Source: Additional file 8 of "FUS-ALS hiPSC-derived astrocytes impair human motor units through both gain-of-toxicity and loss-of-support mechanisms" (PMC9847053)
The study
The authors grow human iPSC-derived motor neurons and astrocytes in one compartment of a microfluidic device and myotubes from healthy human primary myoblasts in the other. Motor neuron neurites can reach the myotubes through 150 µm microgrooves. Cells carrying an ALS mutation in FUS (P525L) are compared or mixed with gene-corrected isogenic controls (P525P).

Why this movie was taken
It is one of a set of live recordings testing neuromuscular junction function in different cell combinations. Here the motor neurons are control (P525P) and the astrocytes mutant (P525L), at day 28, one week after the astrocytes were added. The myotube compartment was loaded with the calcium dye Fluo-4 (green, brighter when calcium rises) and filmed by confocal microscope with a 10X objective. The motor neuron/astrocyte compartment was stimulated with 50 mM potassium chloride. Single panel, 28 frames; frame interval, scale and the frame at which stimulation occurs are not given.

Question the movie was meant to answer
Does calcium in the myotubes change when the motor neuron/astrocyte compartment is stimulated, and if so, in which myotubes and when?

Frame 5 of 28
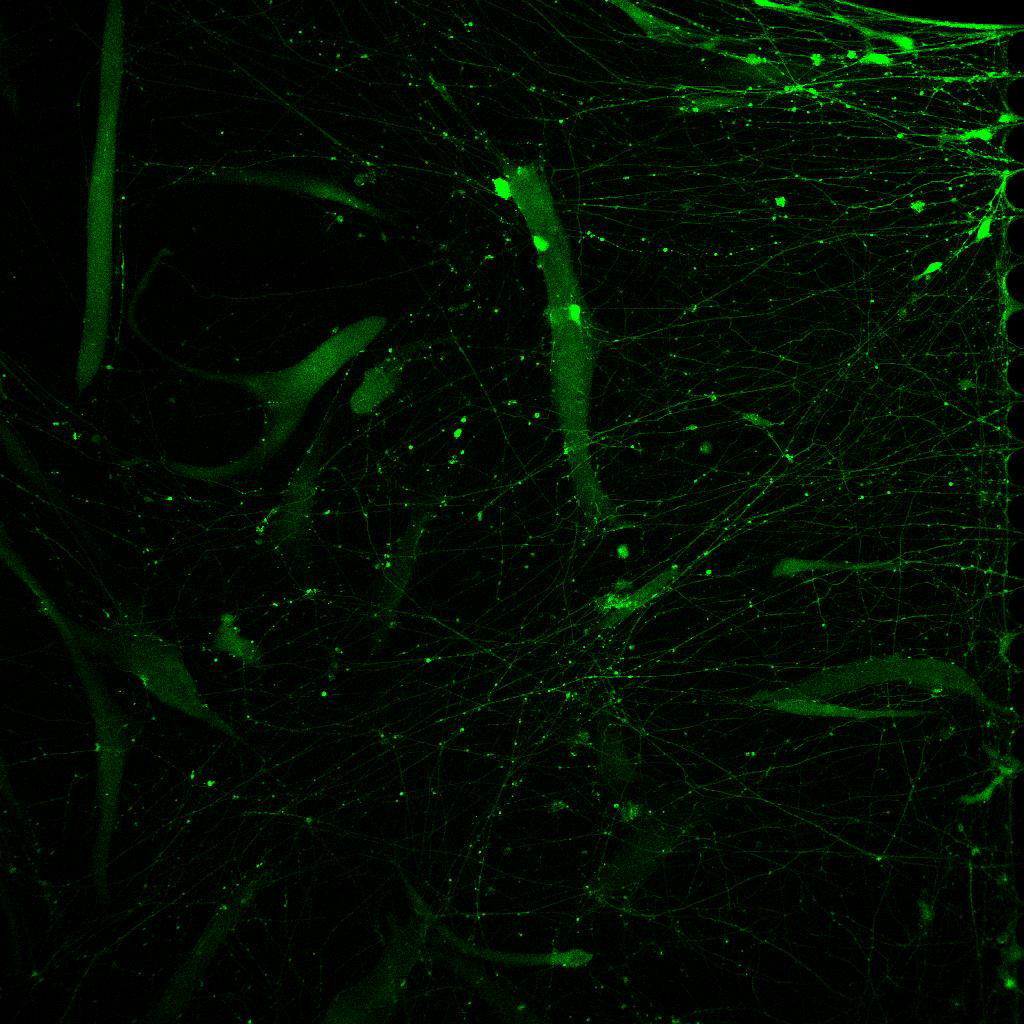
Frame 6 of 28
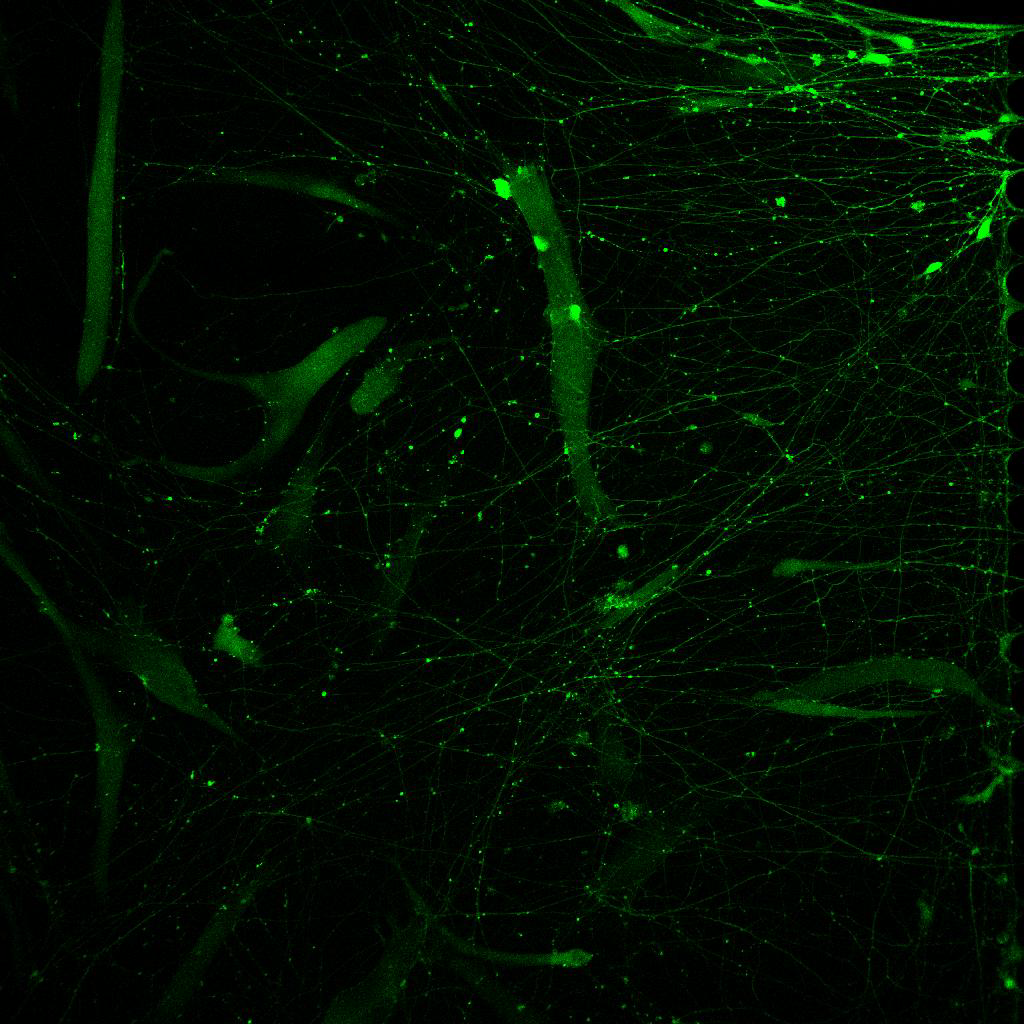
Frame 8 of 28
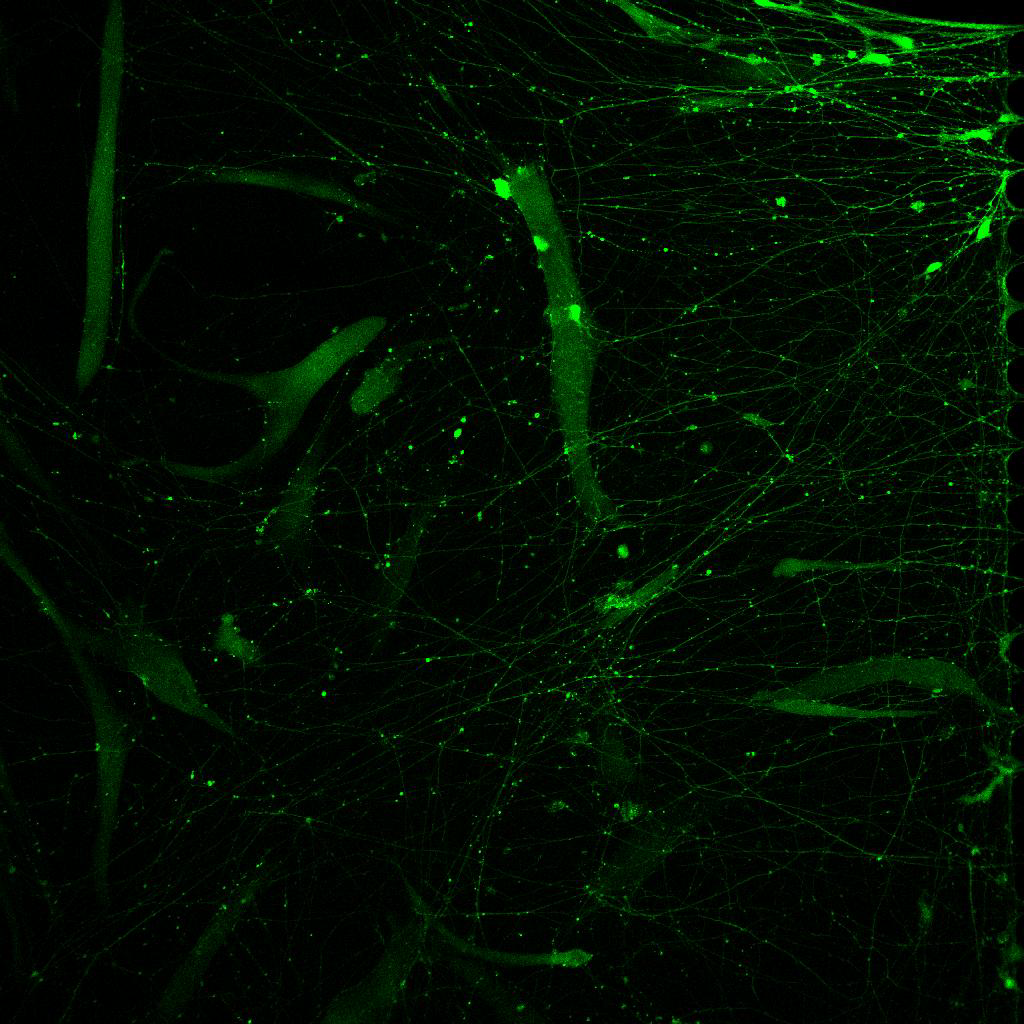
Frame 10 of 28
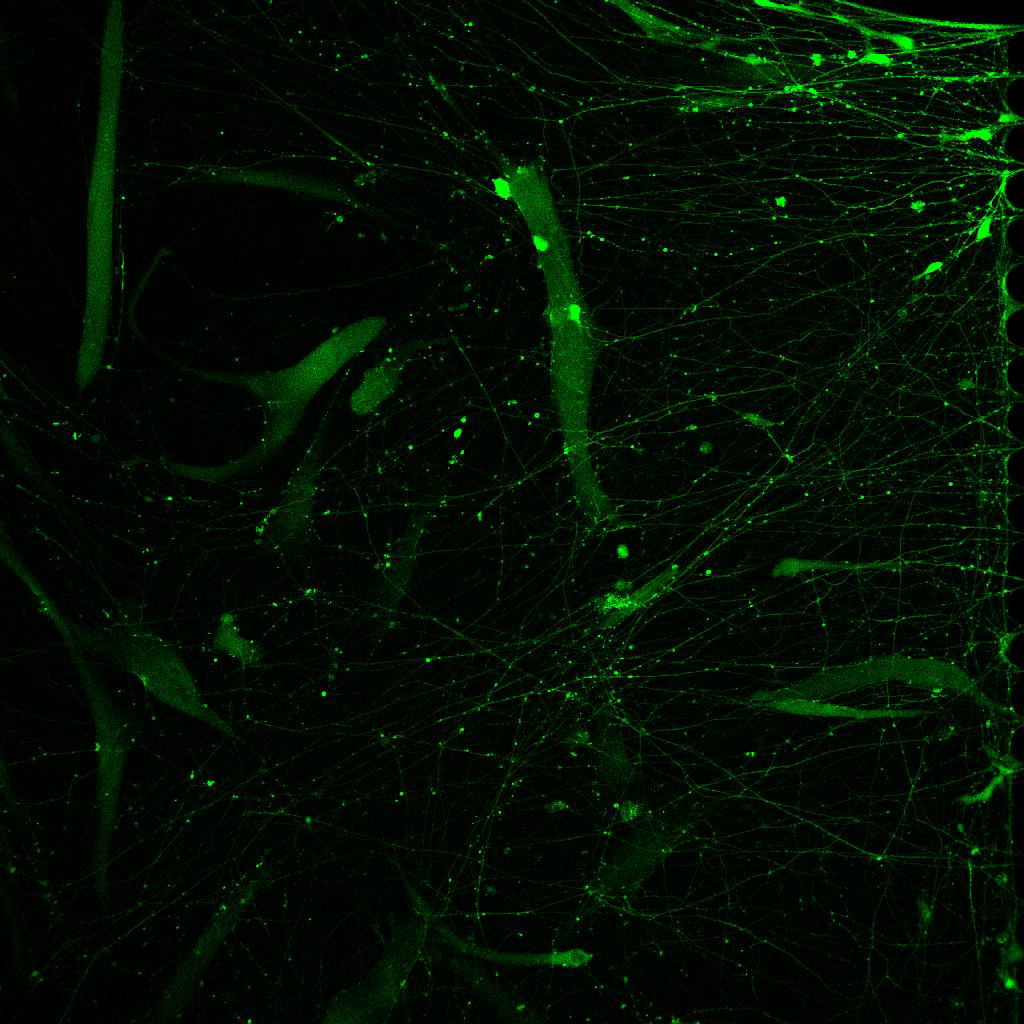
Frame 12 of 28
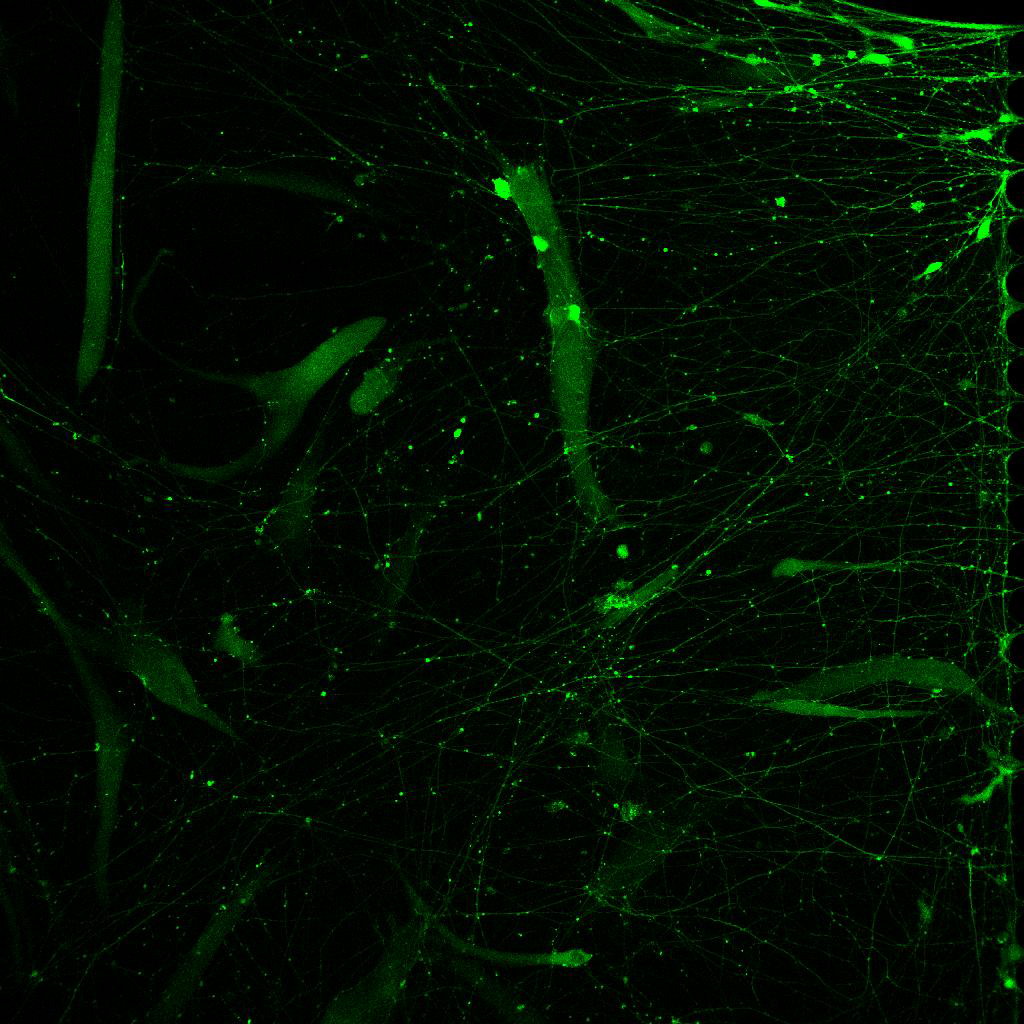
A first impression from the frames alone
All three active myotubes start their rise at a cell end, and the rise does not fill the cell evenly. Seen: the rise starts at the end facing the central myotube (frame 4), at the far tip of the broad myotube (frame 13) and at the tapering lower end of the lower slender myotube (frame 18). The middle of the broad cell stays unchanged. Established: an action potential set off by a synapse would invade an excitable myotube within milliseconds and should raise calcium along it almost at once. Inference: these events look like local release without a propagated action potential, so counting them as junction responses could mislead. Ends are also attachment and fusion sites, so tension-gated entry or immature excitability at tips are options alongside local synaptic input.

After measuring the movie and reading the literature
Muscle cells light up only in part
In this recording, calcium rose in only one part of two muscle cells, and perhaps of a third, and stayed there for several frames instead of filling the cell; whether nerves caused this was not tested.

What decides the mechanism could not be tested here: there is no voltage record, cell label, drug or known KCl frame. What follows is a spatial finding in two cells, possibly three, of one field.

A muscle cell that fires an action potential should raise calcium along its length almost at once; in C2C12 myotubes this takes under 25 ms. In the broad myotube, calcium begins to rise at frame 13 near its lower end, peaks at frame 14 and spreads into two feet. It then stops: the half-height edge moves from 64 to 83 px over frames 13-15 and stays near there through frame 22, while the far half hardly changes. No cell border is visible at the stopping line. The lower slender myotube behaves alike from frame 18, with four to five tenths of its axis active. The rises are far larger than the focus tilts at frames 5-7 and 22-24, and drift is at most 0.5 px.

The first reader's account needs correcting. The upper profile was active on its left in frame 1, on its right from frame 4, on its left again at 7-8 and on its right at 28, across a quiet gap. It may be two cells. None of three starts lies at the tip, though all lie towards an end. Other profiles also flash, one small cell four times.

In four sister movies, six of eight re-traced cells filled at least seven tenths of their axis at onset by both measures; two were less even by one or both measures. The small cell in this movie also filled in one frame. So the assay can show whole-cell events, but the contrast is not absolute, and one field per condition says nothing about the mutant astrocytes.

Local release or entry without a propagated action potential fits best. This is inferred. Neurite load is high at two of three start sites, which leaves focal synaptic input possible but weakly supported. Overlapping cells and conduction failure at branches (discussed for rat myotubes) remain open. Staggered onsets and activity in frames 1-3 suggest that some events are spontaneous, as seen before stimulation in another human coculture.

The source paper takes influx as proof of transmission and plots whole-curve intensity; I found no spatial account. The nearest paper opened already shows local and global calcium in myotubes, so this is a new case of a known kind. Its use is practical: score local and whole-cell, time-locked rises separately, and test with fast imaging, tetrodotoxin and tubocurarine.

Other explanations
1. Overlapping or end-to-end separate cells, each filling fully: about 25% overall, about 50% for the upper cell (two alternating foci with a quiet gap). Against for broad and lower: no visible border, edge moves then stops. Not excluded without a label.
2. Local response at nerve contacts (a subset of the best explanation, about 20%). Neurite load at the start site ranks at the 84th, 97th and 67th percentile of positions in the cell, so only 2 of 3 are high; neurites are everywhere, no synapse marker, onsets spread over frames 4-18.
3. Tension or fusion at ends (about 10%): sites lie towards ends but 0 of 3 at the tip; rigid drift is small; contraction was not measured.
4. Action potential that fails at a branch or width change (about 10%): discussed for rat myotubes; the broad cell has forked feet. Not tested.
5. Focus shift (<5%): field-wide and smaller. KCl leak (<5%): direct KCl gives a field-wide rise.

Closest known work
Nearest: PMC5593883 (opened). C2C12 myotubes: light-driven depolarisation gives cell-wide calcium in <25 ms; uncaged calcium stays within about 20 um; with cadmium the light response becomes local. Same: local and global calcium in myotubes. Left as new: partial rises without imposed local trigger, in human myotubes with motor neurons and astrocytes, in 2-3 cells.
PMC5095645 (opened): rat myotubes, spontaneous action potentials, discusses failure at bifurcations and electrical coupling; electrodes, no calcium maps.
PMC8647380 (opened): human motor neuron-muscle coculture with calcium oscillations before stimulation; no subcellular map in the passages read.
PMC11222430 (opened): ACh-evoked calcium in hiPSC myotubes, partly bungarotoxin-resistant; no initiation map in the passages read.
From memory, untested: older reports of spontaneous local release and waves in developing myotubes.

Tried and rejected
My earlier claim that 7 of 7 sister-movie cells fill in one frame is withdrawn: a check used some lines that ran off or between cells, and re-tracing gave 6 of 8. Drift, saturation or focus as cause: rejected. 'Starts at the tip': 0 of 3. A common stimulus-locked onset: not found, but the KCl frame cannot be fixed because neurite brightening at frames 5-6 coincides with the focus tilt. One right-to-left wave in the upper cell: not accepted, its left part is active first in the file. Speed not claimed: no scale or frame interval.

